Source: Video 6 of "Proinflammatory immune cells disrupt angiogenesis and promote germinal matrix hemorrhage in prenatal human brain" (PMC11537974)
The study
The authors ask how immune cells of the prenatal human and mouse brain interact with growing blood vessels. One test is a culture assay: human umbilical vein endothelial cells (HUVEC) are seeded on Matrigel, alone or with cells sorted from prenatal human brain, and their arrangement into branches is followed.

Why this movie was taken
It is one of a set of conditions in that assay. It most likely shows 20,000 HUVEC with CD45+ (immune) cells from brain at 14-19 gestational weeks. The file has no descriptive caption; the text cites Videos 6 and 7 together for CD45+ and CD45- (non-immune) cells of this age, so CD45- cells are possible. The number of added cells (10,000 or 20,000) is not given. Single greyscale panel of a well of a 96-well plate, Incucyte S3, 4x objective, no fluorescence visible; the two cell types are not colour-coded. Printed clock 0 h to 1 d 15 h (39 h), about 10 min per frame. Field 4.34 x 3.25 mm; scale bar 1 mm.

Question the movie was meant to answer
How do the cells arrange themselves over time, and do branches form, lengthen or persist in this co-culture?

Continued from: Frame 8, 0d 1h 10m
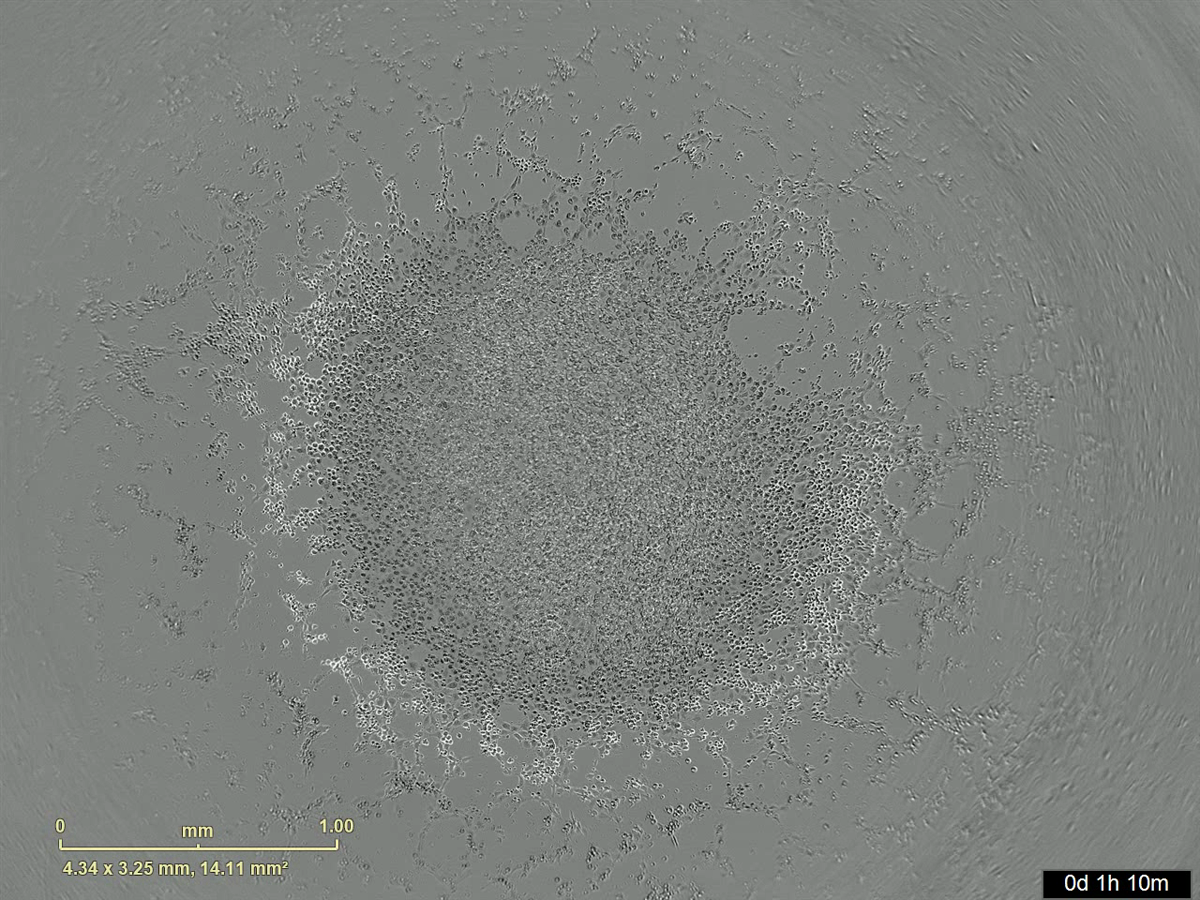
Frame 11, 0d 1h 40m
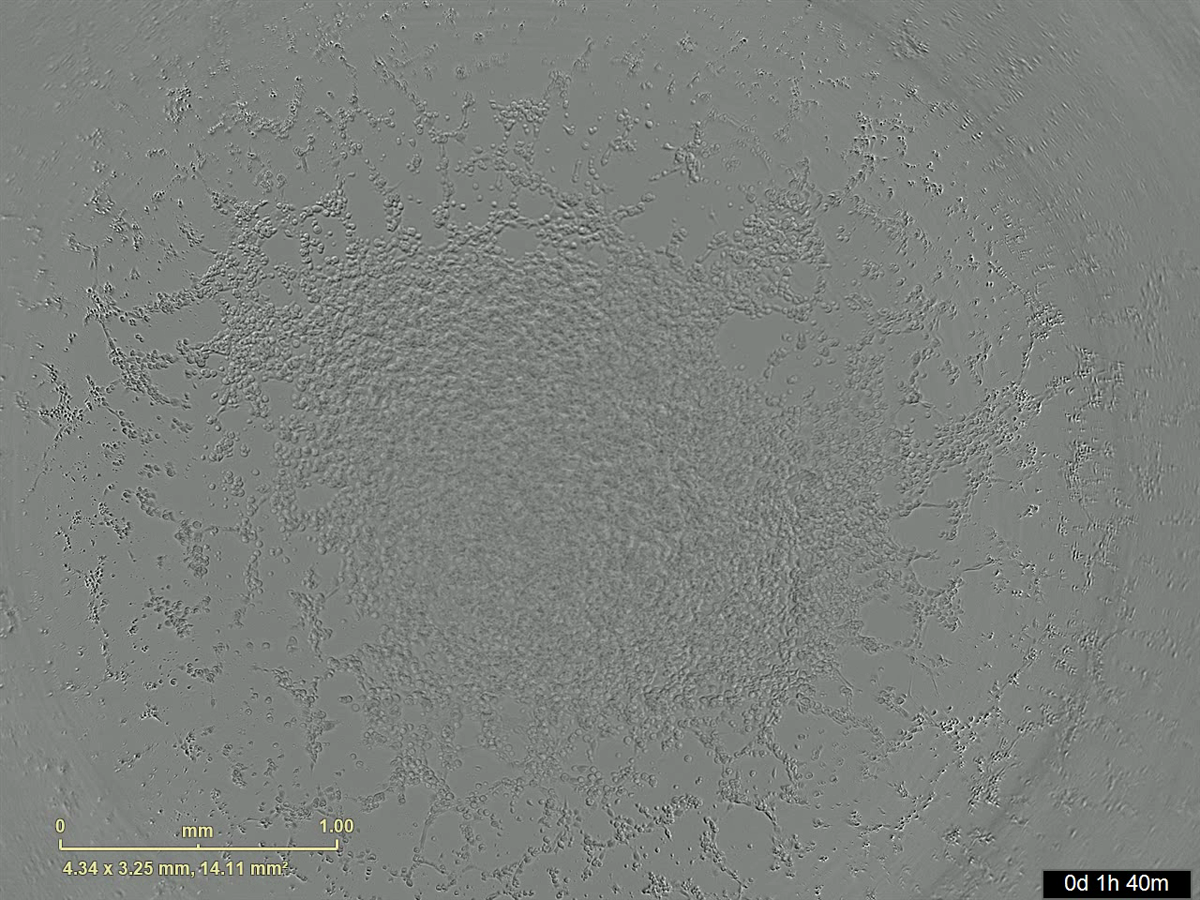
The endothelial cells are consolidating local contacts into short strands around open spaces, while the crowded disc keeps contracting slowly without splitting. Above and to the upper right of the disc, cells that were loosely scattered now touch in more continuous chains and patches. The small bare patch at the upper rim persists, lined by nearly continuous touching cells. The larger one at the upper right widens as its inner border withdraws by about 0.04 mm, and other rounded gaps persist to the right of the disc. Integrin anchorage and cell-cell adhesion, probably VE-cadherin between HUVEC, may be stabilising these borders while traction gathers neighbours.

By 1 h 30 min, rim cells and clumps outside have moved about 0.06 mm toward the centre since the start, at a nearly constant pace. At the lower-left rim, elongated and flattened cells appear among the round ones, supporting active spreading. The sudden relief-like, sheet-like look of the disc is a focus change, not fusion into a monolayer, and the better-resolved outer strands partly reflect it too. No mature cord network has formed, and any effect of the brain-derived cells remains unresolved.

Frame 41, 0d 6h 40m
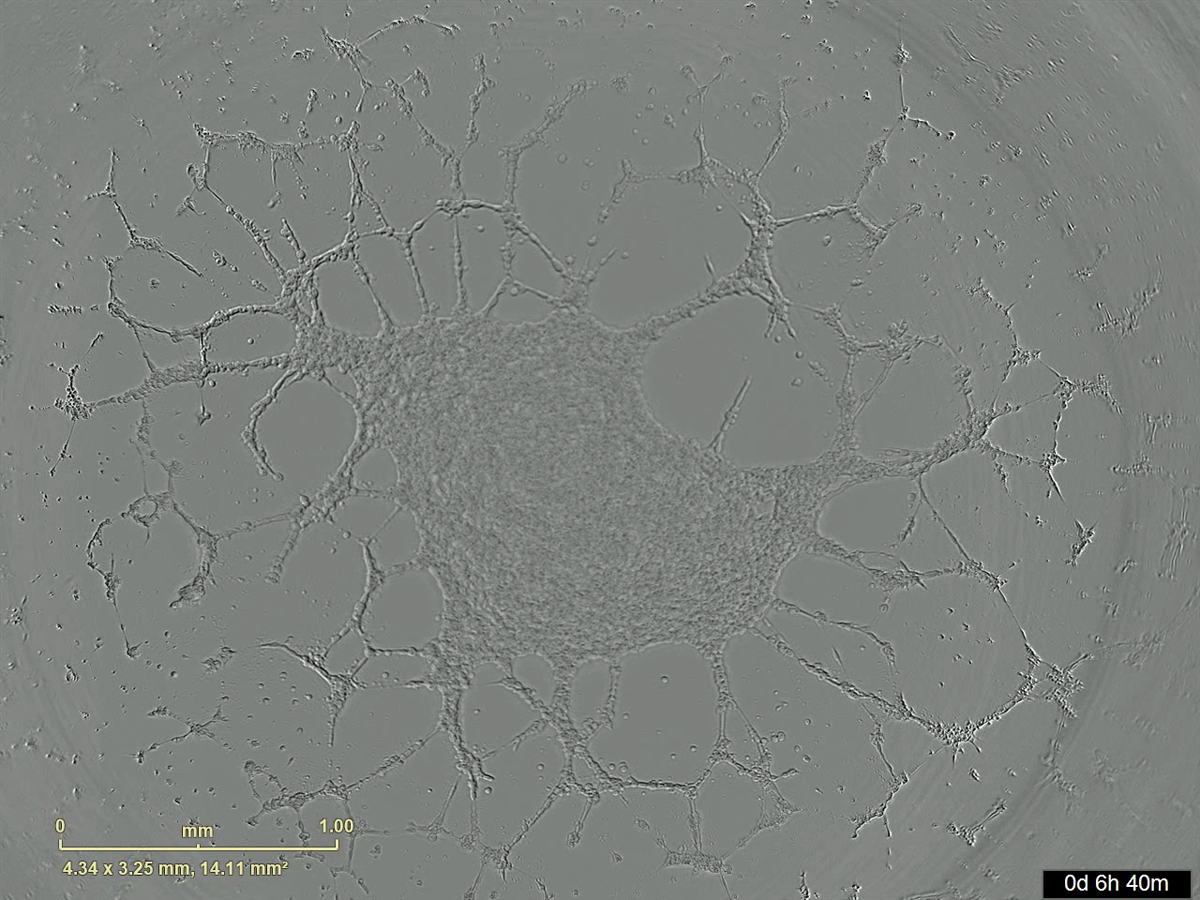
The endothelial cells have turned loose contacts into a branched network by pulling together. Clumps already strung out at 1 h 40 min condense along their existing lines into narrow, smooth cords, so this is mainly traction and cell alignment rather than sprouting. Strands straighten by about 3 h 20 min, most meshes are recognisable by 4-5 h, and later change is mostly thinning and smoothing.

The crowded disc keeps contracting, its mean width falling from roughly 2.2 to 1.3 mm, and its edge becomes smooth and scalloped. As it withdraws, it leaves radial cords anchored to outer clusters, while the bare patch at its upper right widens severalfold. Actomyosin tension carried through the gel and VE-cadherin junctions probably drives both; in other Matrigel cultures, cells and gel move together as holes open, without multicellular sprouting (PMC6834294).

Some links are already failing: left of the disc, a curved strand that reached the cord below by a thin thread at 5 h 10 min has a free end by 5 h 50 min, probably because tension exceeded adhesion. The brain-derived cells' role remains unresolved.

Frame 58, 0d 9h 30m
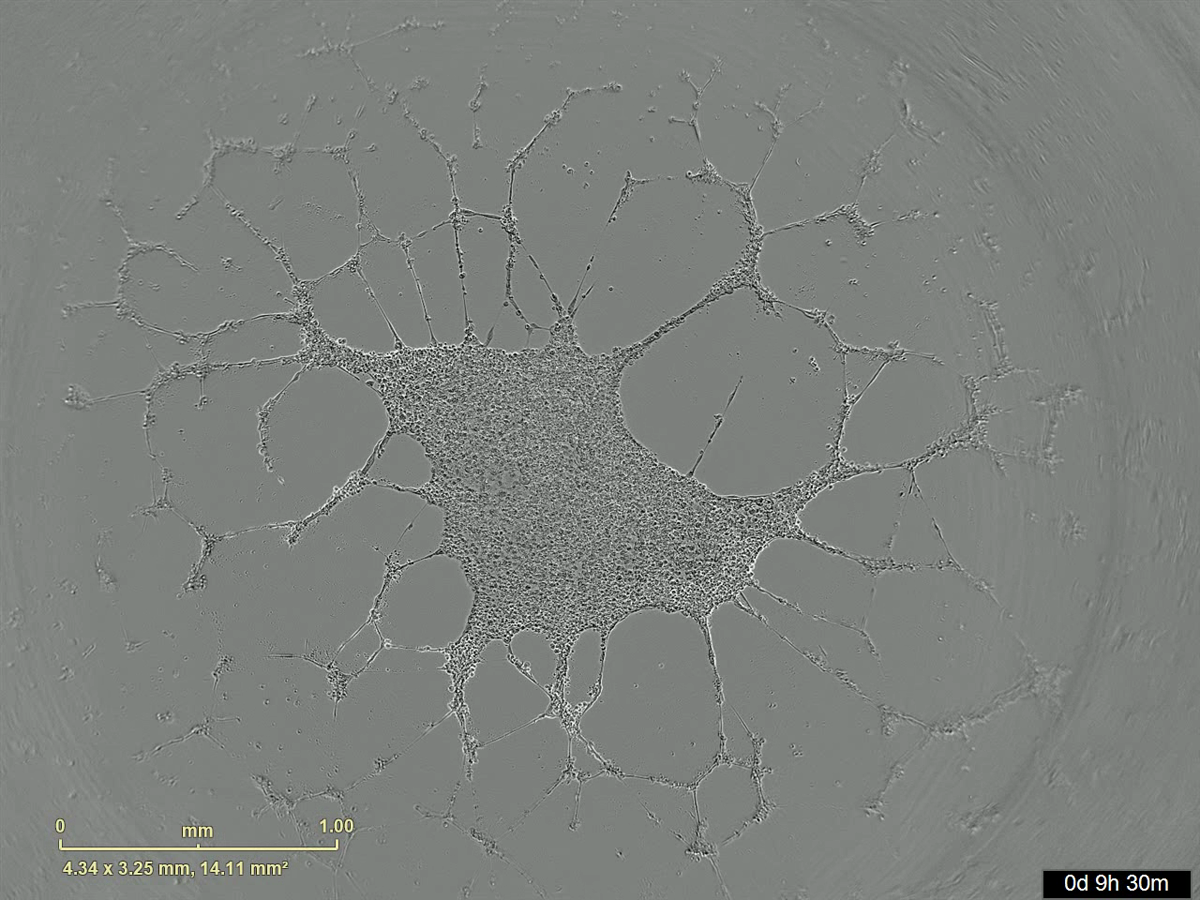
The endothelial cells are now remodelling an existing network rather than building a new one. The central mass keeps contracting, gradually and without a sudden collapse, its long axis shortening from about 1.7 to 1.5 mm, while its rim draws into smooth concave arcs between anchored cords. Open meshes therefore grow, especially at the upper right, and the radial cords above and below become longer and thinner. This fits sustained actomyosin tension through cell junctions and gel, with cells probably also moving from cords into nodes and the mass.

Not all change is loss: at the far left, loosely strung clumps tighten by about 8 h into a nearly continuous cord that closes a large mesh. On the lower right, most thin links hold, but a side strand that reached or nearly reached the cord below at 7 h 30 min ends free by 8 h 50 min, probably where adhesion yielded. The outer links look broken at 9 h 30 min only because the periphery is out of focus, and the cobbled texture of the mass is also largely focus, not new cell rounding. Most main branches persist, but a stabilising role for the brain-derived cells cannot be judged without the other conditions.

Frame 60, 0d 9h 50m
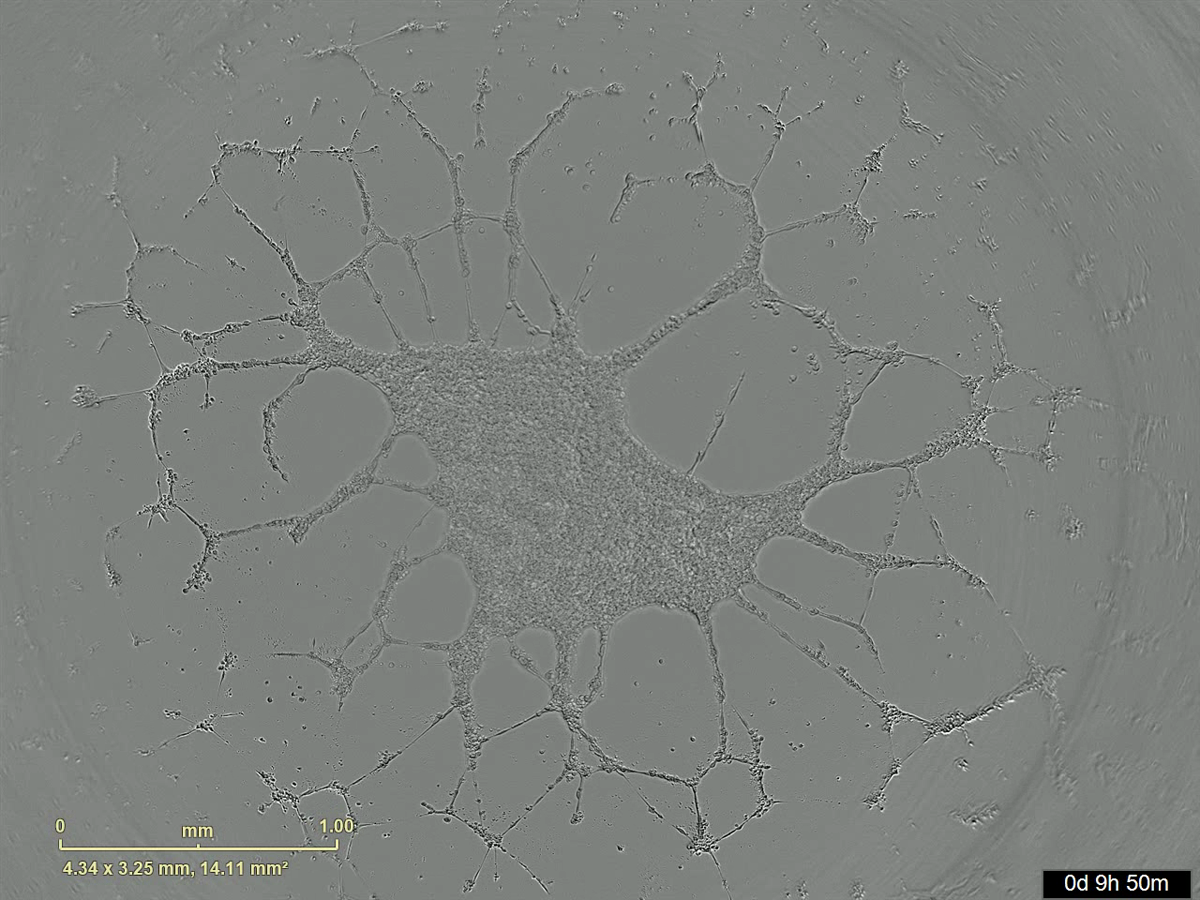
The endothelial network holds its layout over these 20 minutes. The central mass and the concave arcs at its rim barely move, with the long axis near 1.5 mm and an area close to 1.0 mm², so contraction is now slow. Its softer, flatter texture is a focus change, not fusion or spreading.

The radial cords above the mass all stay attached. One seems to stop short of the rim, but a fine thread still spans the last stretch, so a single drawn-out cell or protrusion is probably carrying the load there. At the far left, too, the cord that closes the large mesh has been drawn down to a thin strand in its middle without clearly parting.

Tension therefore seems to thin the weakest bridges before it breaks them, as adhesion and stretching share the strain. Outer clusters remain joined by straight, taut-looking links, including the long strands on the lower right. The brain-derived cells' contribution is still unresolved.

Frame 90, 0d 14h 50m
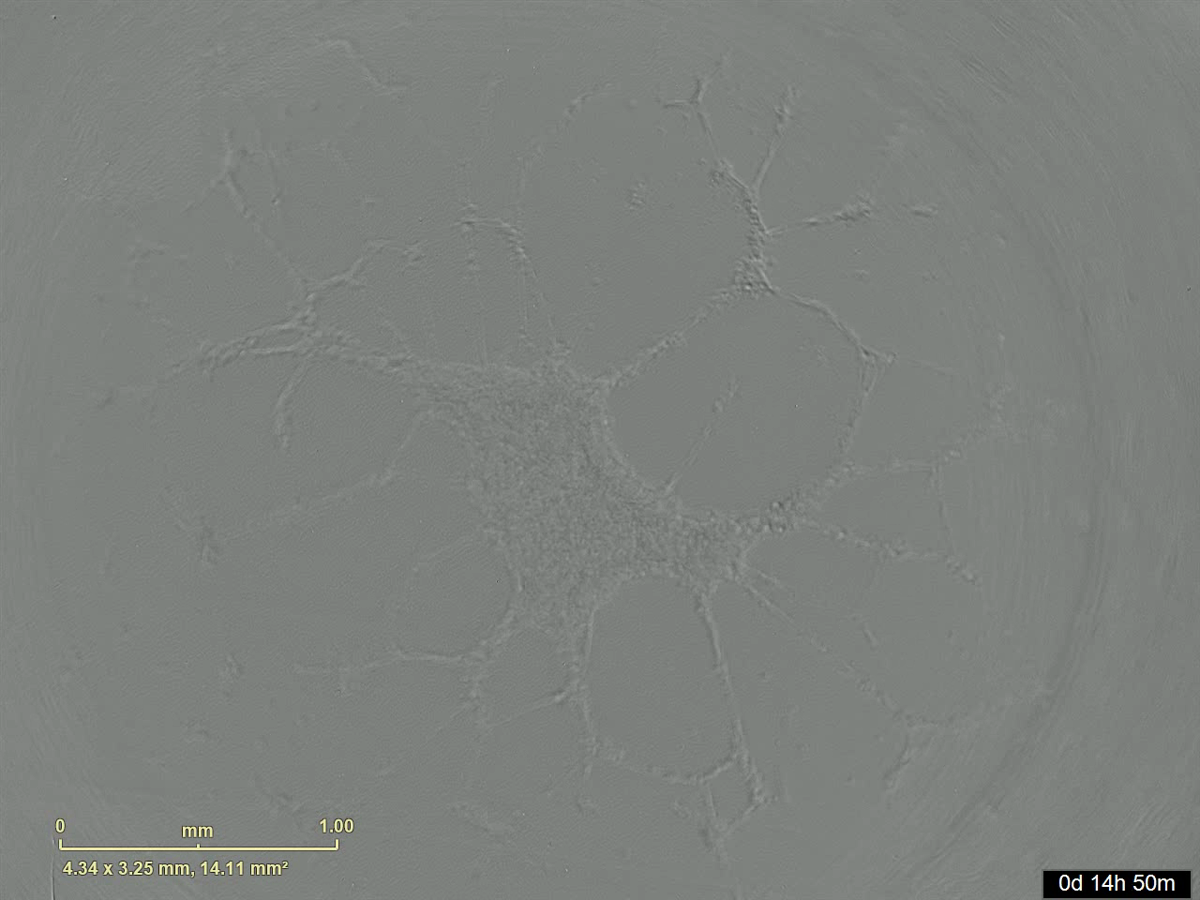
The central mass keeps contracting while its main connections hold, so the endothelial cells are coarsening the network. The upper part narrows from about 0.85 to 0.6 mm, gradually rather than in one collapse. Its left and lower rims retreat and its corners are drawn into longer, tapering arms. Most outer nodes move little, such as the upper-right junction at about 0.04 mm, but the upper-left corner and the lower-right cluster creep inward by about 0.1 mm. Actomyosin tension is probably shortening the mass against cords anchored in a gel that slowly yields.

The free strand inside the upper-right mesh supports this: its base recedes with the rim by about 0.16 mm while its tip follows by less than half as much, stretching it from about 0.41 to 0.47 mm. Below the mass, the large mesh extends upward, and two cords flanking a narrow slit now look like one, probably zipped together by adhesion.

The sharp fading between 12 h 20 min and 13 h 10 min is focus loss, since the main layout survives it, so missing fine links cannot be counted as breaks or cell death. The brain-derived cells' influence remains unresolved.

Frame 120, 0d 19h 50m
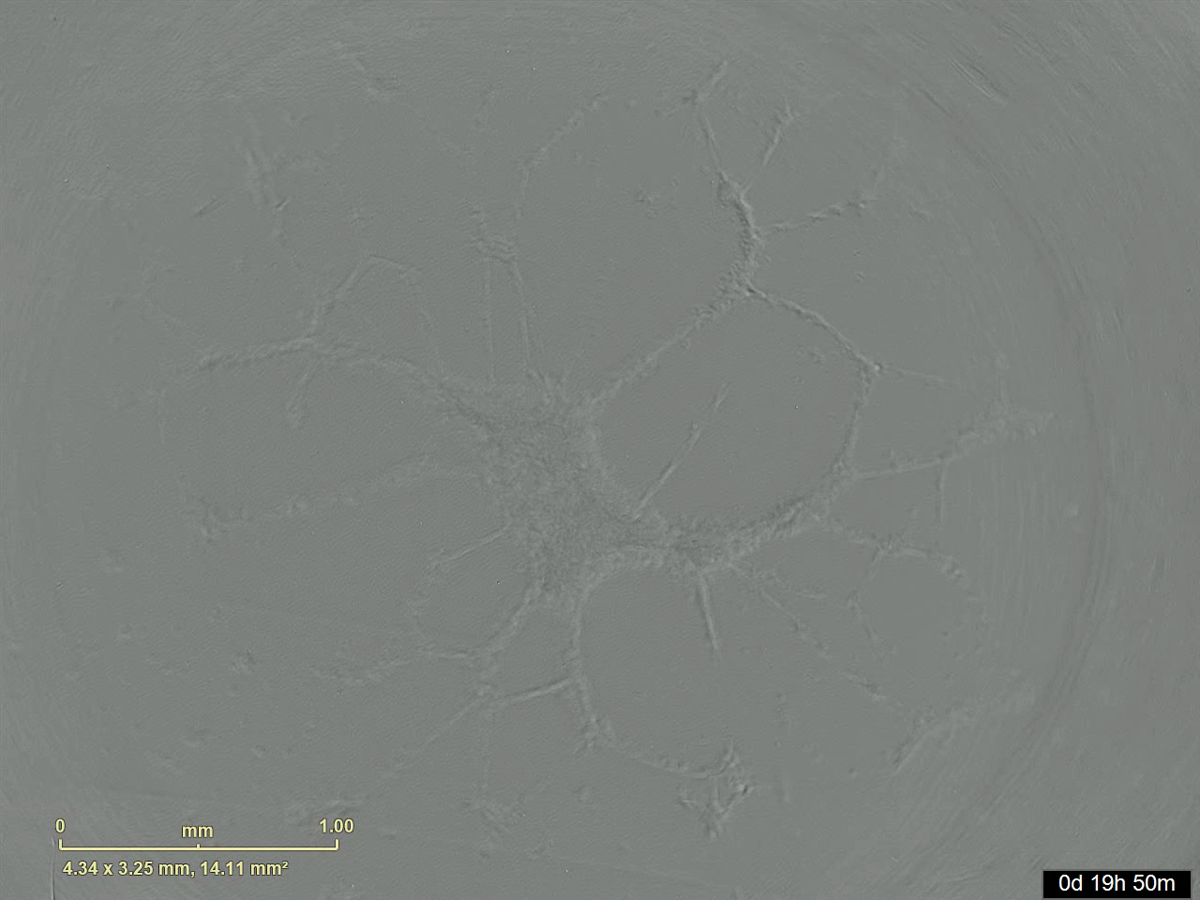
The endothelial network is still coarsening, but anchored cords are now failing as well as the weakest threads. The upper mass narrows gradually from about 0.6 to 0.5 mm, and the base of the free strand in the upper-right mesh recedes again while its tip stays nearly fixed.

The cord along the right side of the large lower mesh had thinned to a thread by 17 h 20 min. By 19 h it ends in a tapered tip about 0.2 mm short of its outer cluster, with at most a faint filament left, so the mesh is open or nearly so. At the far upper left, one strut of a small triangular loop is lost between about 18 h and 18 h 40 min, while the larger loop beside it stays closed. Sustained actomyosin tension probably outlasted adhesion where few cells bridged the gap.

Most thick branches persist, and sharply focused moments show the far-left mesh closed. The upper-left corner keeps creeping inward, so gel attachments are yielding as well. The current fading is focus loss, not dissolution. The role of the brain-derived cells remains unresolved.

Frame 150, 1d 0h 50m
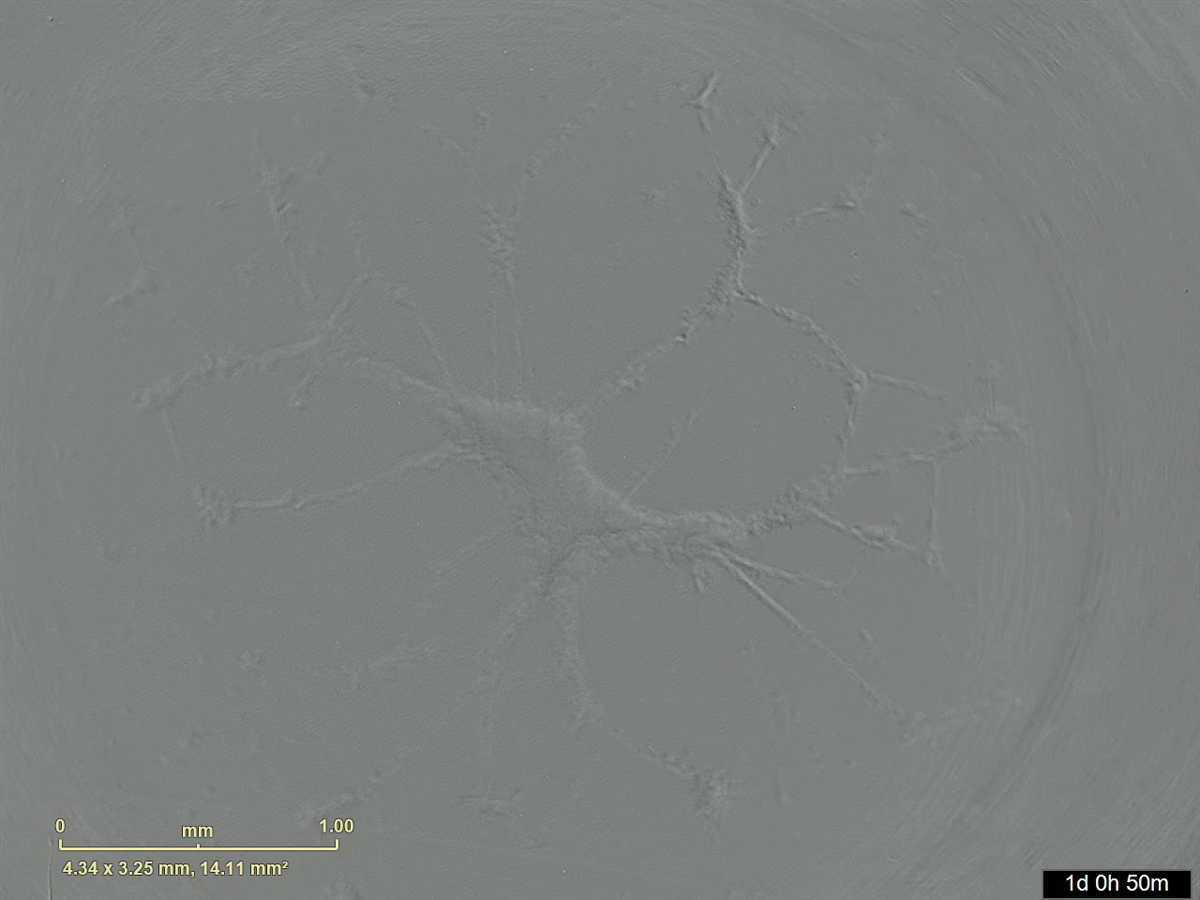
The endothelial network is losing side branches while its centre still contracts. The upper mass narrows from about 0.5 to just over 0.4 mm, most of it by 22 h 40 min, so tension still exceeds resistance there.

The broken cord below the mass, about 0.3 mm long at 20 h, shortens to a stub, mostly after about 22 h. With no partner to pull against, its cells are probably being drawn back into the rim. The free strand in the upper-right mesh behaves differently: it stays about 0.5 mm long with its tip in place, so its tip probably still grips the gel. Above the mass, two neighbouring radial cords are drawn together as the rung between them shortens, and their nodes fuse by about 21 h 40 min.

In the upper right, a side cord thins to a faint line at its thick junction and the strand above it thins to a thread. The main loop persists, and the small mesh to the right of it stays closed by a fine link throughout. No frame after 22 h 40 min is sharply focused, so faded lower-left cords cannot be called lost. The brain-derived cells' role remains unresolved.

